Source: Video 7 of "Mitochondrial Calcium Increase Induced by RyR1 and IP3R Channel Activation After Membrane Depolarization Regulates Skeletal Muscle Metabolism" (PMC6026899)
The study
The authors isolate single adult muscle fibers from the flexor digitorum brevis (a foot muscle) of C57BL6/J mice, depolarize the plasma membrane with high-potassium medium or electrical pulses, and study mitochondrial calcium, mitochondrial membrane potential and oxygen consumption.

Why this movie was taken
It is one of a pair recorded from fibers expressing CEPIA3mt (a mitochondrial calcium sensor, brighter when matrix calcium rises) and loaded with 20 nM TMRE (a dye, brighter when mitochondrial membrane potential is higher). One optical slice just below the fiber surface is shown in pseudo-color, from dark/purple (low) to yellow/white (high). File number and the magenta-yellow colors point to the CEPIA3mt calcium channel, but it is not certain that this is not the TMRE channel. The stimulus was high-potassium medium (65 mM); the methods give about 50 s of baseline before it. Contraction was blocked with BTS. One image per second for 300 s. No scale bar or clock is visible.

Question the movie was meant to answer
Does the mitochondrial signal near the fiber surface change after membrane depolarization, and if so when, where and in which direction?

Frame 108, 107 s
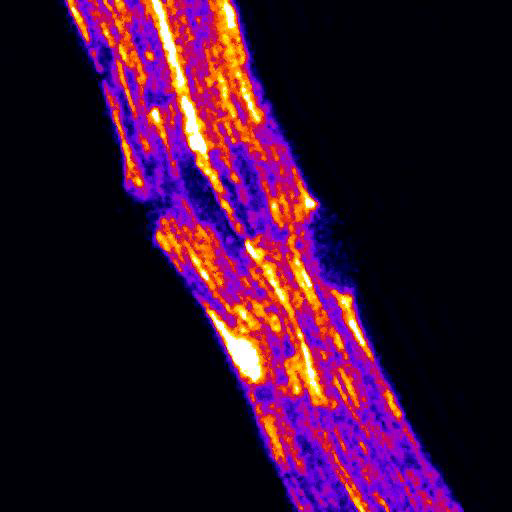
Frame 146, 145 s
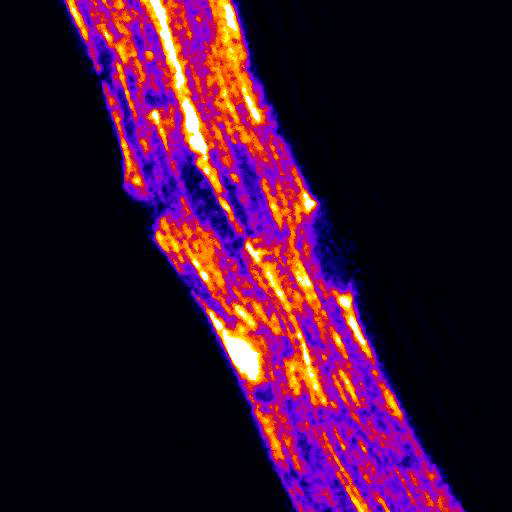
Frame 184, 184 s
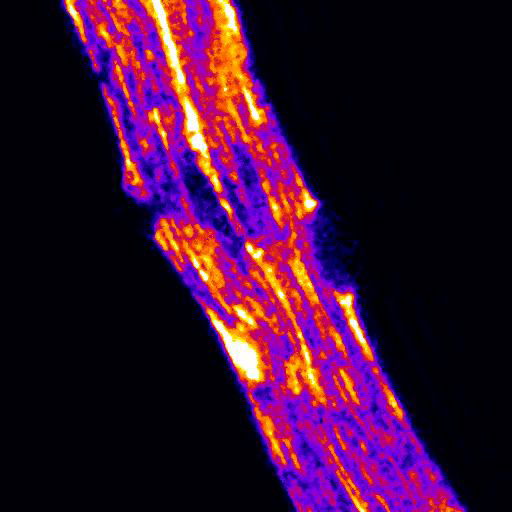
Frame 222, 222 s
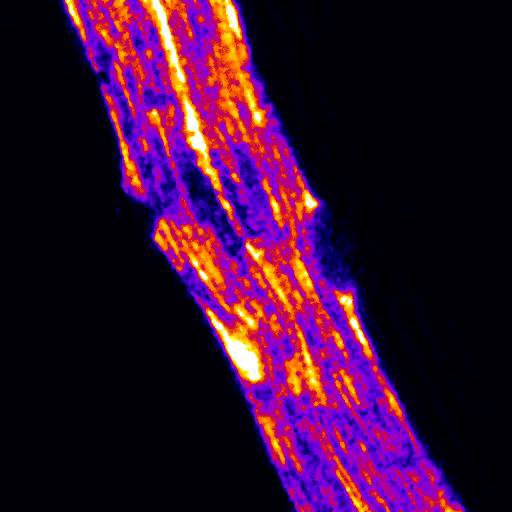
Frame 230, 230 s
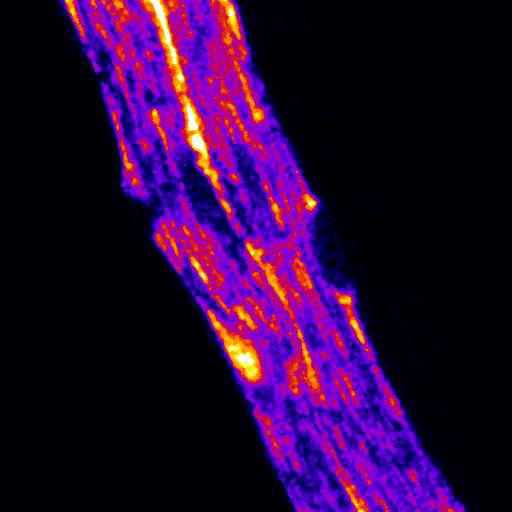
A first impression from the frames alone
Matrix calcium signal stays high while the companion TMRE signal drains away. SEEN: CEPIA3mt reaches about 1.5 times rest and sags only about 6% up to 226 s. NOTES (companion movie): TMRE falls from about 95 s to roughly 30% of rest by 222 s. ESTABLISHED: uniporter entry is driven by inner-membrane potential, and plasma-membrane depolarization alone lowers TMRE. INFERENCE: either most of the TMRE loss reflects the plasma membrane and the inner potential is largely kept, or efflux is so slow or matrix buffering so strong that calcium is trapped despite a real loss. The further collapse at 227 s shows that considerable potential probably remained during the plateau.

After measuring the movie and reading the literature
Mitochondrial calcium stays high while voltage dye drains
In this one muscle fiber the calcium signal inside mitochondria stays about 1.4-1.5 times rest for two minutes while the companion voltage dye falls to about a third; the paper already plots this, and the final collapse follows an added uncoupler (FCCP).

What could not be tested comes first. The movies contain no plasma-membrane probe, no pH sensor and only one fiber recorded in both channels, so the cause of the plateau is inferred.

The observation itself is solid. After inverting the color scales, CEPIA3mt in unsaturated fiber stands at 1.48 of rest at frames 96-106, 1.56 at 120-130 and 1.46 just before frame 226, while TMRE falls from 0.94 to 0.32. The channels are in register, and 302 of 302 blocks show the divergence. It is one fiber of one.

The "further collapse at 227 s" is no surprise: the supplement states that FCCP, an uncoupler, was added at 230 s. The dye also does more than drain. Strings are falling by about frame 86, while the gaps between them brighten to 1.46 times rest. Gaps rise in 33 of 36 larger blocks; gaps rise and strings fall together in 19 of 36. This favors some inner-membrane depolarization over a pure plasma-membrane effect. One measurement speaks against leaning on it: the string-to-gap ratio was already sliding from 3.88 to 3.24 before potassium arrived, then fell only somewhat faster. I therefore give no millivolt estimate.

The paper's own figures weigh more. In Fig. 6D, blocking both calcium release channels keeps TMRE flat in high potassium, although the plasma membrane should still depolarize. That argues against the reader's first option, that the loss is mostly plasma membrane. It does not exclude a contribution to the late loss, a distortion well described for such dyes. The second option, trapped calcium, is not excluded either. CEPIA falls from 1.41 to 0.95 within about five seconds of FCCP action, but Fig. 3A shows FCCP lowering CEPIA even in blocked fibers that had no calcium rise, so acidification or loss of resting calcium contributes. Control and blocked fibers end near the same level there, which suggests that the extra calcium does leave (inference). The third inference, that considerable potential remained, agrees with the further TMRE fall on FCCP.

None of the main finding is new. Fig. 6A plots both traces with similar amplitudes and marks FCCP, and the text cites Movies S7 and S8. Its axis seems half the movie's length, an inference. Fig. 2C shows calcium decaying to near baseline in other fibers, so the plateau is not general. What remains open is why calcium persists, and whether the brightening gaps are deeper mitochondria, as the authors propose, or moving dye.

Verdict: observation confirmed in one fiber, interpretation partly supported, already in the source paper.

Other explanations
1) Mostly plasma-membrane depolarization, inner potential largely kept: about 25%. FOR: 65 mM K+ should depolarize the sarcolemma by tens of mV; a threefold dye loss equals only about 30 mV of summed potential (inference); slow dye exit distorts such traces (PMC4942067); the string/gap ratio drifts before K+. AGAINST: Fig. 6D double block; gap gain while strings fall. 2) Slow efflux or strong buffering as main cause of the plateau: about 15%. FOR: slow matrix decay is known in muscle (PMC9297197); in Fig. 2C CEPIA takes about 250 s to decay after a cytosolic transient of seconds. AGAINST: fall within about 5 s on FCCP, though acidification may share in it. 3) pH effect on CEPIA3mt as main cause: about 5%. FOR: final level 0.41 of rest; FCCP fall in double-blocked fibers. AGAINST: rise abolished by the double block (Fig. 3A, B). 4) Bleaching, drift, focus, color scale: about 5%. AGAINST: TMRE total flat in baseline, drift at most 0.5 px, CEPIA texture mostly kept; FOR: string/gap drift before K+. Separately, the gap gain may be intermyofibrillar hyperpolarization as the authors propose (Fig. 6E, F); not separable here.

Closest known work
Nearest: PMC6026899, the source (opened), plots the same divergence in Fig. 6A. Left as new: only the string-versus-gap timing in one fiber. PMC4942067 (opened, passages): TMRM with a plasma-membrane probe; traces are distorted by slow, potential-dependent dye crossing and need correction; beta-cells, no paired matrix calcium in muscle. PMC9297197 (opened, passages): review; slow matrix calcium decay in muscle and efflux as a limit; no paired TMRE seen. PMC7779810 (opened, passages): static TMRE-poor segments in mouse FDB fibers; not a K+ response. PMC4178183 (abstract only): test of mitochondrial connection in mouse muscle.

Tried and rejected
An inner-membrane estimate of 10-15 mV from the string/gap ratio: withdrawn, the ratio was drifting before K+. FCCP fall as proof that calcium was not trapped: weakened by Fig. 3A. CEPIA bleed-through into TMRE: rejected, strings gain most CEPIA but lose TMRE. LUT error: gap gain remains in the red channel. Block-by-block link of calcium rise to TMRE loss: weak, r -0.24. Bleb beside the kink as a dye-only compartment: CEPIA also rises there. Ten searches found no other paired CEPIA/TMRE record in muscle.

